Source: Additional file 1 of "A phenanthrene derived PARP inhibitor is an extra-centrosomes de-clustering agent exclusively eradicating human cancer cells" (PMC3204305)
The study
The authors treat cultured human cancer cells and normal proliferating human cells with PJ-34, a phenanthridine that inhibits PARP enzymes, and with other PARP inhibitors. They examine cell viability, the cell cycle, spindles, centrosomes and chromosomes, using flow cytometry, fixed-cell staining and live confocal imaging.

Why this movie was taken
It follows one randomly selected live MDA-231 cell (human triple-negative mammary cancer line, in which cells with more than two centrosomes are common) under PJ-34. Cells were transfected with γ-tubulin-GFP (green, centrosomes) and histone H2B-RED (red, chromosomes). PJ-34 (20 µM) was added 24 h after transfection; after 18 h in the drug, cells were scanned overnight by confocal microscope, for about 15 h, with PJ-34 still present. Single panel, 129 frames; no clock or scale bar is visible in the first and last frames, and the frame interval is not stated. The blue background is not explained; it may be a transmitted-light image shown in blue.

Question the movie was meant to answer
How do the centrosomes and chromosomes of a PJ-34-treated MDA-231 cell behave over time, and what becomes of the cell?

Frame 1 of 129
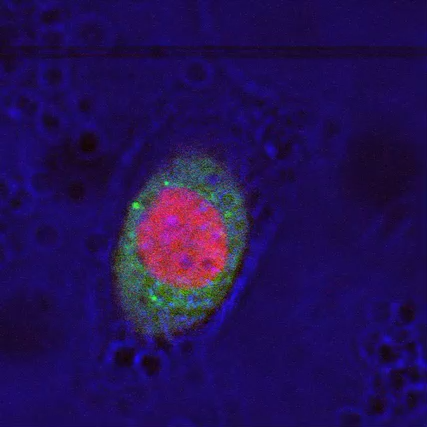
This breast cancer cell is in interphase after about 18 hours in PJ-34, and its γ-tubulin is gathered at several scattered sites. H2B fills a single, smooth-edged nucleus with no condensed chromosomes. The gaps in H2B are probably nucleoli, another sign that mitosis has not begun. Most γ-tubulin-GFP is a soluble pool spread through the cytoplasm and largely kept out of the nucleus, but at least three bright foci lie around it: a large one and a smaller one on one side, about two-fifths of a nuclear width apart, and another toward the opposite end of the cell, with a fainter candidate along the far flank.

γ-tubulin nucleates microtubules at centrosomes, which normally number one or, after duplication, two, and become the two spindle poles. More than two foci suggests the extra centrosomes common in this line, although overexpressed γ-tubulin can also form aggregates, and one optical plane may miss some foci. In other work, cancer cells survive with extra centrosomes by clustering them into two poles at mitosis; if clustering fails, the spindle becomes multipolar and chromosomes can be missegregated, often lethally. Extra centrosomes in untreated cancer cell lines were also found gathered beside the nucleus in interphase, and PJ-34 moderately dispersed such clusters in a neuroblastoma line (PMC4260758). The scatter here could therefore be a drug effect, but no view of this cell before the drug exists, and the test of clustering at spindle poles comes only when a spindle forms.

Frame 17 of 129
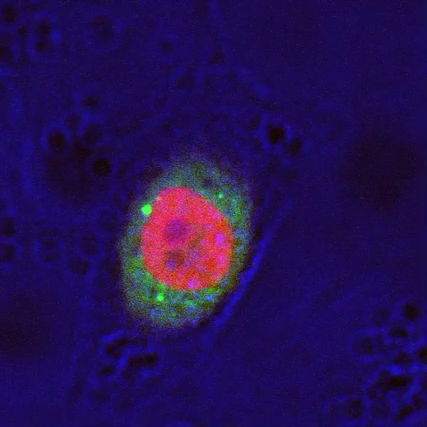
The cell stays in interphase, while two of its γ-tubulin sites on one side of the nucleus draw together. If the frames span the 15 hours evenly, this covers roughly two hours. The large focus and its smaller neighbour close from about two-fifths to a sixth of a nuclear width, mostly in the second half of the interval. Dynein and microtubules can gather centrosomes like this in interphase, although movement in depth could shorten the apparent distance. H2B still fills a smooth nucleus with gaps that are probably nucleoli, so no spindle is expected yet.

The faint candidate on the far flank now recurs as a compact focus, which strengthens the case for a fourth γ-tubulin site. The large focus dims midway, then returns bigger and brighter and stays so through the last few frames. Its neighbour comes and goes, and is now barely visible at the nuclear edge. The large focus may be recruiting γ-tubulin, as centrosomes do when they mature before mitosis, or gathering overexpressed protein into an aggregate. Drift through the focal plane could also explain the change, especially as the other foci do not enlarge in step. The sites on opposite sides of the nucleus have not converged.

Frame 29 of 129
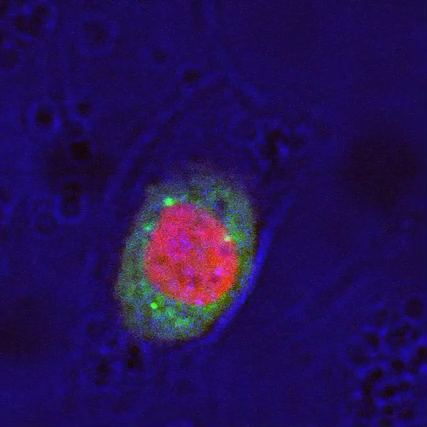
The cell is still in interphase, but its two neighbouring γ-tubulin sites are moving apart again along the nucleus. Their separation holds at about a sixth of a nuclear width for the first few frames, then grows to over a third, close to what it was at the start. Motors acting on microtubules can separate centrosomes before mitosis, but H2B shows no condensation and the pair has now come together and parted, so this is probably ordinary interphase wandering.

The enlargement in the last note now looks less like maturation or aggregation: the large focus shrinks and nearly fades while its neighbour brightens into the dominant one. Sites moving through the optical plane probably explain this exchange, though real gain and loss of γ-tubulin cannot be excluded. The focus at the opposite end likewise vanishes and returns.

On the far flank, foci appear at different points along the nuclear edge, either one mobile site or several. At least four sites are visible together now, still dispersed, but clustering remains untested without a spindle.

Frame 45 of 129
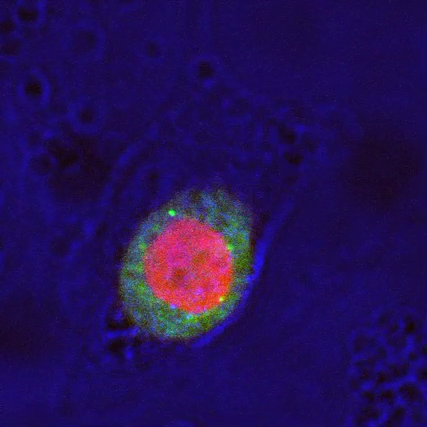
The cell remains in interphase, about five hours in if the frames are evenly spaced, and its γ-tubulin sites still show no sign of gathering. Two foci now sit at separate points on the far flank of the nucleus, seen together mid-interval and again at the end. This settles the earlier doubt: the flank holds at least two sites, not just one mobile one.

The focus at the opposite end drops out early and does not return, while the dominant focus fades once and reappears. Movement out of the optical plane explains this more simply than repeated disassembly. If the faint site near the dominant focus is its earlier neighbour, the pair has drifted further apart, to about half a nuclear width.

The cell body shortens slightly and the nucleus becomes rounder. H2B still shows gaps, probably nucleoli, and no condensed chromosomes, so this is probably an interphase shape change rather than mitotic rounding.

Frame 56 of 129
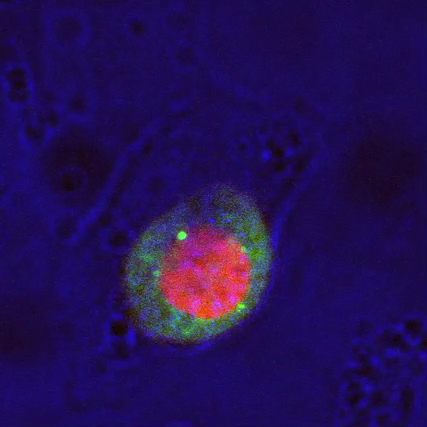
The cell stays in interphase, with no sign of chromatin condensation. By the end H2B dims on the side of the nucleus facing the dominant γ-tubulin focus, as part of the nucleus probably tilts out of the optical plane; a similar one-sided dimming midway through the interval reversed within a frame or two. Elsewhere H2B is no coarser than before, and the nucleus is intact.

The dominant focus disappears briefly, returns small, then becomes much larger and brighter over the last few frames. As it swells it shifts by about a quarter of a nuclear width in a single frame interval, so a neighbouring site may have come into view in its place, as in the earlier exchange. The lower far-flank focus also brightens somewhat. Centrosomes recruit γ-tubulin like this before mitosis, but the other two sites stay faint and H2B gives no support, so refocusing or aggregation is more likely than maturation.

Four sites are visible together at the end, spread around the nucleus. If all are active centrosomes, the cell would have to cluster them to build a bipolar spindle.

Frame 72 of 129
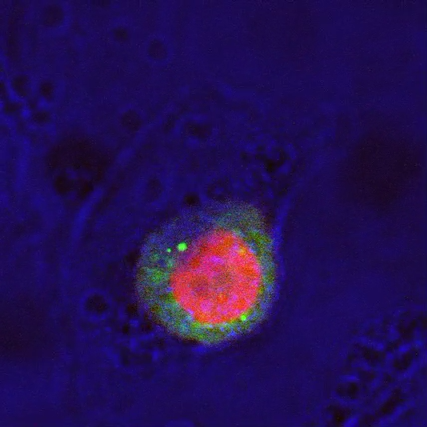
The cell remains in interphase, but two of its γ-tubulin sites have drawn together. The dominant focus and the faint one beside it close from about half a nuclear width to roughly a sixth, quickly at first and then slowly. The pair had been drifting apart, so this reverses that trend. Dynein and microtubules probably pull them together, as they gather centrosomes in interphase cells, although movement in depth could shorten the apparent distance. It is not the mitotic clustering that matters here, because no spindle exists, and the lower far-flank focus stays across the nucleus.

H2B regains even brightness around nucleolus-like gaps, so the earlier one-sided dimming was probably a focal effect. By the end the nucleus flattens and dims where it faces the pair, perhaps indented by centrosomal microtubules or tilted. The lower far-flank focus enlarges and then shrinks, arguing against sustained maturation. A focus at the nucleus's lower edge is visible for about half an hour if the frames are evenly spaced, possibly a fifth site.

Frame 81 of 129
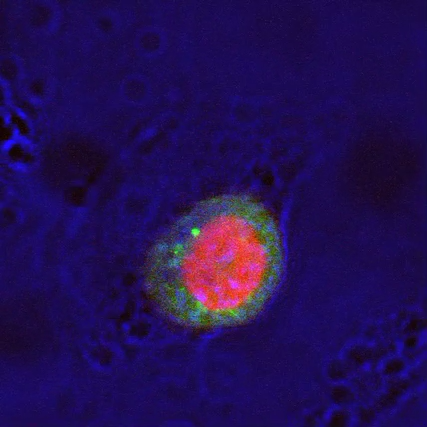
The cell remains in interphase, a little over nine hours into imaging if the frames are evenly spaced, with H2B filling a smooth nucleus and no condensed chromosomes. The nucleus regains a rounded outline on the side facing the dominant γ-tubulin focus, although that focus stays at its edge. This weakens my idea that centrosomal microtubules were indenting it and favours tilting through the optical plane.

The close γ-tubulin pair does not visibly fuse. The smaller site keeps about the same spacing at first, then blurs and drops out while the dominant one swells and becomes compact again. A shift in focus probably explains both. Faint granules near the dominant focus at the end could include the partner, slightly further away, so lasting pairing is unproven.

The lower far-flank focus stays across the nucleus, brightens, and then disappears from view by the end. It never approaches the pair, so its loss probably reflects movement out of plane rather than clustering, though dispersal of γ-tubulin remains possible.

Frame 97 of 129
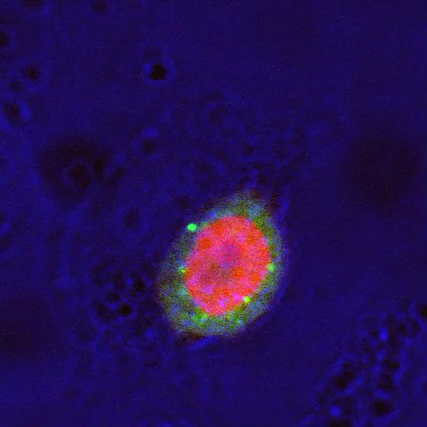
The cell is still in interphase, about eleven hours into imaging if the frames are evenly spaced, and its γ-tubulin sites remain dispersed. H2B fills an intact nucleus with no condensed chromosomes; its brief dimming on one side midway reverses, as a focal shift would. The wait for mitosis alone does not show arrest, since a cell cycle in this line commonly takes more than a day.

The lower far-flank focus soon returns near its old position and its upper neighbour follows, which makes the γ-tubulin dispersal I considered unlikely. Both persist, varying in brightness, so they are probably stable structures moving through the optical plane.

A small focus now sits beside the nucleus about half a nuclear width from the dominant one. If it is the former partner, the pairing was transient. The cytoplasm on this side has drawn in, leaving the dominant focus near the cell margin, probably through a change in cell shape or tilt.

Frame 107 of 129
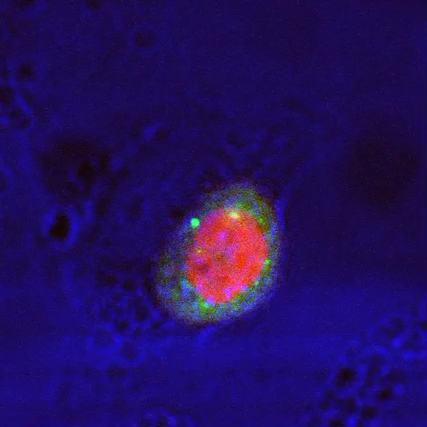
The cell is still in interphase, about twelve and a half hours into imaging if the frames are evenly spaced, and it now shows at least five γ-tubulin sites at once. A focus appears over the end of the nucleus near the dominant site and persists to the end, while both far-flank foci and the site beside the nucleus remain visible for the first few frames after it appears. It overlaps H2B, so it probably lies just above or below the nucleus rather than inside it. It could be a known site that has come into view, a newly formed one, or an aggregate.

The site beside the nucleus brightens, then shrinks, and a faint spot ends just inside the nuclear outline, probably as the site slips over or under the nucleus. The lower far-flank focus fades but has done so before. The sites have not gathered, and H2B shows no condensed chromosomes. Its nucleolus-like gaps look less distinct, which a shift in focal plane could explain.

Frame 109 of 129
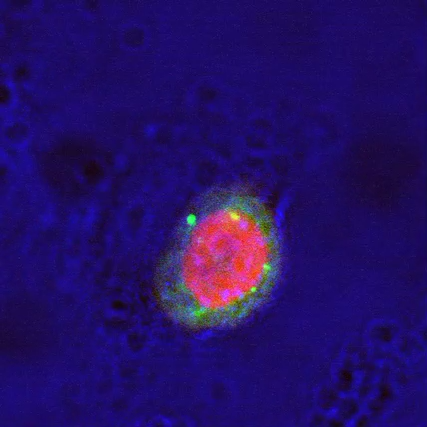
The cell remains in interphase and its γ-tubulin sites stay dispersed. Over these three frames, H2B still fills an intact, smooth nucleus with no condensed chromosomes. Its mottling is mostly the background channel overlapping the H2B, so it gives no good evidence of chromatin condensation.

The lower far-flank focus, which had been fading, is compact and bright again, while its upper neighbour persists at about the same spacing. This supports a lasting structure slipping through the optical plane rather than one being disassembled. The focus overlapping the end of the nucleus also persists, so it is not a passing flicker, but whether it is a centrosome or an aggregate is still unknown. The faint spot just inside the nuclear outline nearly disappears, probably by moving out of plane.

The dominant focus shifts slightly along with the nearby nuclear edge, so this looks like small movement of the whole cell, not centrosome migration.

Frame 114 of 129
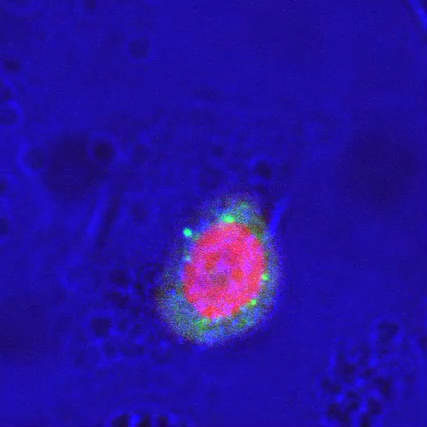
The cell is still in interphase, a little over thirteen hours into imaging if the frames are evenly spaced, and it shows five γ-tubulin sites together without gathering them. The focus that overlapped the end of the nucleus brightens, then ends just outside the H2B, in the cytoplasm. This supports my reading that it lay above or below the nucleus, not inside it.

A small site emerges beside the dominant focus, faint at first and then distinct. It is probably the spot last seen just inside the nuclear outline, now slipping back into view. The two come within about a sixth of a nuclear width, then separate to about a third as the small one fades. Their approach is brief, like the earlier transient pairing. The dominant focus shrinks when its neighbour is clearest, but the small site was already visible before that, so splitting is less likely than refocusing.

Both far-flank foci persist across the intact nucleus, and H2B shows no chromosome condensation, so spindle-pole clustering remains untested.

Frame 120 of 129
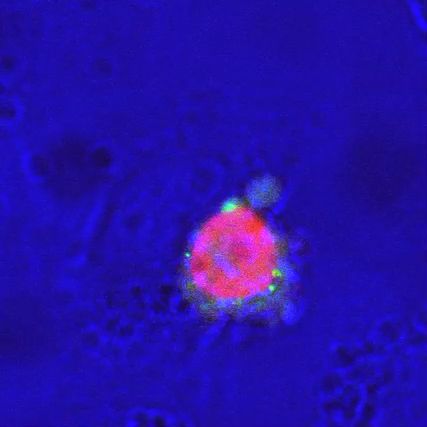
The cell abruptly contracts and blebs, its first major change, about fourteen hours into imaging if the frames are evenly spaced. Two frames earlier the nucleus narrows and cytoplasm withdraws on one side, then partly recovers, either early contraction or tilting. In the last frame the cytoplasm draws in close around the nucleus, a round bleb containing γ-tubulin-GFP cytoplasm bulges beside the dense focus at the nuclear end, and smaller blebs form on the far flank. Actomyosin contraction probably drives this, forcing cytoplasm out where the membrane lifts off its cortex.

In apoptosis, caspase-activated ROCK produces such blebbing, so this may be the start of death. Mitotic rounding can also cause blebs, and stress is another possibility. H2B still fills one rounder, intact nucleus, with neither separate chromosomes nor collapsed chromatin, so neither fate is established.

The leading γ-tubulin site changes: the focus at the nuclear end swells to become the largest, while the formerly dominant one shrinks. In the last frame the end focus caps the nucleus, and only one small compact focus remains where the formerly dominant focus and its neighbour lay. The far-flank foci end closer together. Contraction or tilting could explain these moves, and foci remain on opposite sides of the nucleus, so this is not evidence of mitotic clustering.

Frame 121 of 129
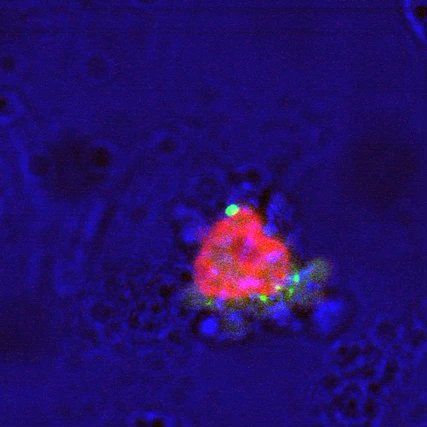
The cell's contraction is now turning violent, and the blebbing looks more like the start of death than mitotic rounding. In a single frame interval, roughly seven minutes if frames are evenly spaced, the large bleb beside the nuclear end is lost from view, and new bulges surround the cell, some containing γ-tubulin-GFP cytoplasm. Blebs normally extend and retract within minutes, so actomyosin is probably still contracting and the cell still has energy.

The nucleus changes from round to roughly triangular, with a notch on one side, probably squeezed by the cortex. H2B remains in one mass but abruptly coarsens, its local contrast rising by about 40%, which probably means chromatin is starting to condense in patches. There are neither separate chromosomes nor the compact fragments of late apoptosis, so death is not yet established.

A compact, bright γ-tubulin focus sits at the nuclear tip. By position it is the nuclear-end site seen just before, not the formerly dominant one, which can no longer be followed. Several foci now line the opposite side, more than before, through refocusing, displacement or fragmentation. The small focus beside the nucleus is no longer visible. The sites remain dispersed, with no sign of spindle poles.

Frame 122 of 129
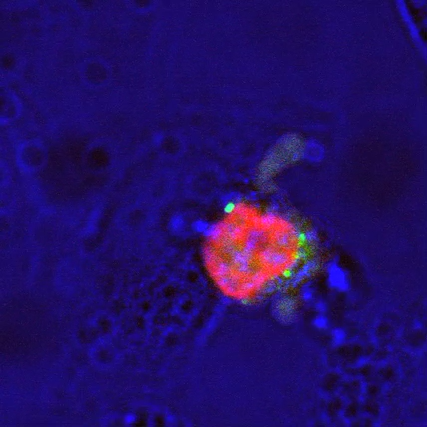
The cell keeps blebbing violently, and the turnover shows that its cortex is still contracting, so it has not yet lost energy or lysed. In one frame interval, the bulge beside the far-flank foci is lost from view, a round bleb appears near the lower nuclear edge, and a curved process about two-thirds of a nuclear width long extends from the nuclear end, near the tip focus. The process holds γ-tubulin-GFP cytoplasm but no H2B or foci, so it is probably a pressure-driven bleb drawn out into a long extension. Dying cells in other work form such protrusions, but this does not prove apoptosis.

The nucleus springs back from triangular to rounder, with only a shallow notch left, which supports squeezing rather than nuclear breakup. H2B stays coarse although the squeeze has eased, so patchy chromatin condensation is a better explanation for its texture than deformation. No mitotic chromosomes can be told apart.

Two far-flank foci shift together around the nucleus at roughly constant spacing while the tip focus stays put. Contraction probably carries them with the cytoplasm; they do not cluster into poles.

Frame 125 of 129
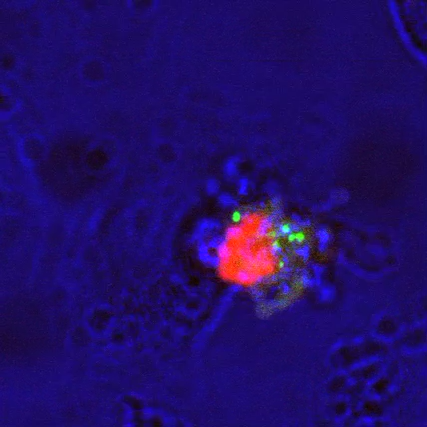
The cell now probably commits to death straight from interphase, because its nucleus collapses. The nucleus shrinks by about an eighth over the first two frame intervals. In the last, it loses more than a third of its remaining visible area, its H2B becomes denser and brighter, and most of the nucleolus-like gaps fill in. This looks like pyknosis, the chromatin compaction of apoptosis, which nucleases and caspases drive in other systems. A focal shift could reduce the outline but would not readily explain the denser H2B. No separate chromosomes or spindle poles appear, so mitotic condensation is unlikely.

The long process is gone by the next frame. Rounded bodies holding γ-tubulin-GFP cytoplasm then bulge beyond the far-flank foci, some seemingly detached, and disappear from view by the end. They may be blebs that retracted or apoptotic bodies that floated away.

Several foci, two of them touching, sit in the cytoplasm left beside the shrunken nucleus. The tip focus stays across from them, so shrinkage and contraction probably crowd these sites, not spindle-pole clustering.

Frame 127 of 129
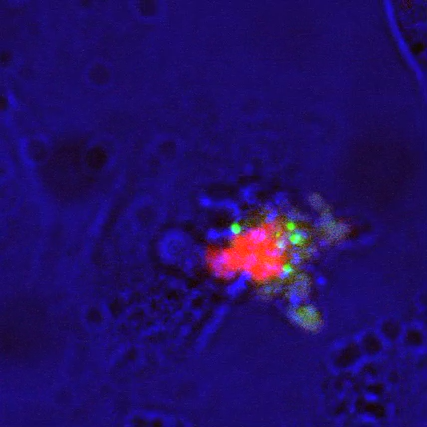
The dying cell keeps blebbing, and its nucleus now begins to lose its shape, which strengthens the case for apoptosis. A rounded bulge next to the nucleus, on the side away from the far-flank foci, first fills with faint H2B. One frame later, a denser lobe of H2B pushes out on that side, while a round bleb further out holds no clear H2B. Weakened nuclear lamina, which caspases cut in other systems, probably lets contraction squeeze chromatin outward; in other cells, blocking ROCK or actin prevents nuclear fragmentation (reviewed in PMC8508646). The lobe remains joined to the main mass, so nuclear fragmentation is not yet shown, and a shift in focus could exaggerate the change.

On the opposite side, γ-tubulin-GFP cytoplasm extends into a branched protrusion and an oval bleb. They still hold this soluble protein, so the cell has not obviously lysed.

The two touching foci end as one larger spot, by overlap or merger, near another focus, with a further one at the lower nuclear edge. The tip focus stays across from them, so no spindle poles form.

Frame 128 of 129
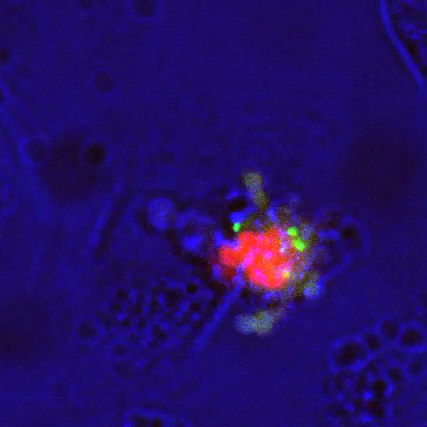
The dying cell is still reshaping its surface, so its cortex probably retains some energy for contraction. In one frame interval, the branched protrusion and oval bleb are lost from their former places, while a curved process extends outward near the tip focus and an elongated bleb lies beyond the lower nuclear edge. Both hold γ-tubulin-GFP cytoplasm, again arguing against wholesale lysis. The H2B-free round bleb now appears farther from the nucleus; it may be detaching as an apoptotic body, or be a new bleb.

The nucleus becomes slightly less elongated as its H2B lobe draws closer, but a cleft now sets the lobe off as a distinct knob. This fits contraction deforming a weakened, condensed nucleus; H2B is almost as bright in the neck as in the lobe, so fragmentation is still unproven.

Two far-flank foci remain distinct but close: the larger spot left by the touching pair, and its neighbour. The focus at the lower nuclear edge dims over H2B, probably moving out of plane, and the tip focus, now smaller, stays on the opposite side. No spindle poles form.

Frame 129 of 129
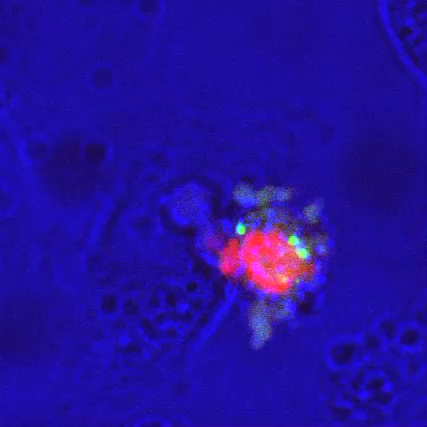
The dying cell is still blebbing, and its nucleus is budding but not clearly broken up. The H2B lobe is set off from the main mass by clefts above and below, yet H2B between them remains nearly as bright as the lobe itself, so the lobe still appears joined. Nuclear fragmentation therefore remains unproven. Faint H2B reaches into the neck of a large round bleb. If this is the bleb I thought might be detaching, it is still attached.

The curved process gives way to a row of small blebs holding γ-tubulin-GFP cytoplasm, so contraction probably continues and the cell has not obviously lysed.

The two far-flank foci remain distinct. They are the larger spot and its neighbour, not the two foci that touched earlier, so whether that pair merged or overlaps is still unknown. The tip focus stays across from them.

The movie thus ends with probable apoptosis from interphase. No mitosis occurred, so clustering at spindle poles was never tested here. An abnormal division before imaging remains possible, and one cell without an untreated comparison cannot tie its death to PJ-34.

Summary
The cell carries several γ-tubulin sites, probably extra centrosomes, which must gather at two poles in mitosis to build a bipolar spindle. This cell never reached that stage. Times assume frames evenly spaced over 15 hours, about seven minutes apart, after 18 hours in PJ-34.

For about 14 hours (frames 1 to 119) it stayed in interphase, with H2B in one intact nucleus and usually four or five γ-tubulin foci scattered around it. Neighbouring foci repeatedly drew close and parted (frames 1 to 29, 57 to 80, 111 to 114), but the set never gathered. Individual foci came and went, mostly by moving through the optical plane, and different sites were brightest at different times.

At frame 120 the cell abruptly contracted and blebbed, probably by actomyosin contraction. H2B coarsened one frame later, and around frame 125 (14.5 hours) the nucleus lost over a third of its area and its H2B grew denser. A lobe then pushed out (frame 127) and still appeared joined at frame 129. This is probably apoptosis from interphase, with γ-tubulin foci still compact on opposite sides of the nucleus.

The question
The movie answers this partly. For this cell the behaviour is clear: the γ-tubulin foci stayed dispersed (frames 1, 56 and 109), no mitotic chromosomes or spindle poles appeared, and the cell blebbed (frames 120 to 122), condensed its nucleus (frame 125) and budded it (frames 127 to 129) without proven fragmentation. Apoptosis is the best reading, but no caspase or membrane-integrity marker confirms it.

The movie does not show whether PJ-34 blocks centrosome clustering at spindle poles, because no spindle formed. The interphase scatter might itself be a drug effect: in other work extra centrosomes in cell lines clustered beside the nucleus in interphase, and PJ-34 moderately dispersed such clusters in a neuroblastoma line (PMC4260758). Without a view before the drug, this stays open. Nor can the movie show that PJ-34 caused the death: there is one transfected, laser-scanned cell and no untreated comparison. A second MDA-231 cell from the study, also scanned overnight in PJ-34, kept scattered foci and stayed intact in interphase, so the outcome varies between cells. Damage from a faulty division before imaging remains possible.

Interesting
1. The visible cytoplasm in the optical plane shrinks by about 40%, mainly between frames 30 and 90, then levels off hours before blebbing, while the nuclear area falls by only about 13%. This could be early volume loss preceding death, rounding up, or loss of adhesion. Confidence in the shrinkage is moderate, in its meaning low, since one optical plane can mislead. Full-depth stacks with a volume dye and an adhesion marker would test it.

2. Blebbing precedes nuclear collapse by about five frames, roughly half an hour, but H2B coarsens only one frame after blebbing begins. Contraction and early chromatin condensation may therefore start almost together, with collapse later. The order is fairly certain here; the cause is not. A caspase reporter, a lamin marker and ROCK or caspase inhibitors would separate the steps.

3. Some γ-tubulin foci remain compact through violent contraction, although which site is brightest changes, around frames 23 to 29 and again around 117 to 120. They could be durable centrosomes, or aggregates of overexpressed protein. Confidence in their persistence is moderate; their identity is open. In the second cell, irregular clumps give way to fewer, rounder foci, which could be gathering centrosomes or coalescing aggregates. Staining for centrin and pericentrin, microtubule regrowth, and endogenous tagging would distinguish these.

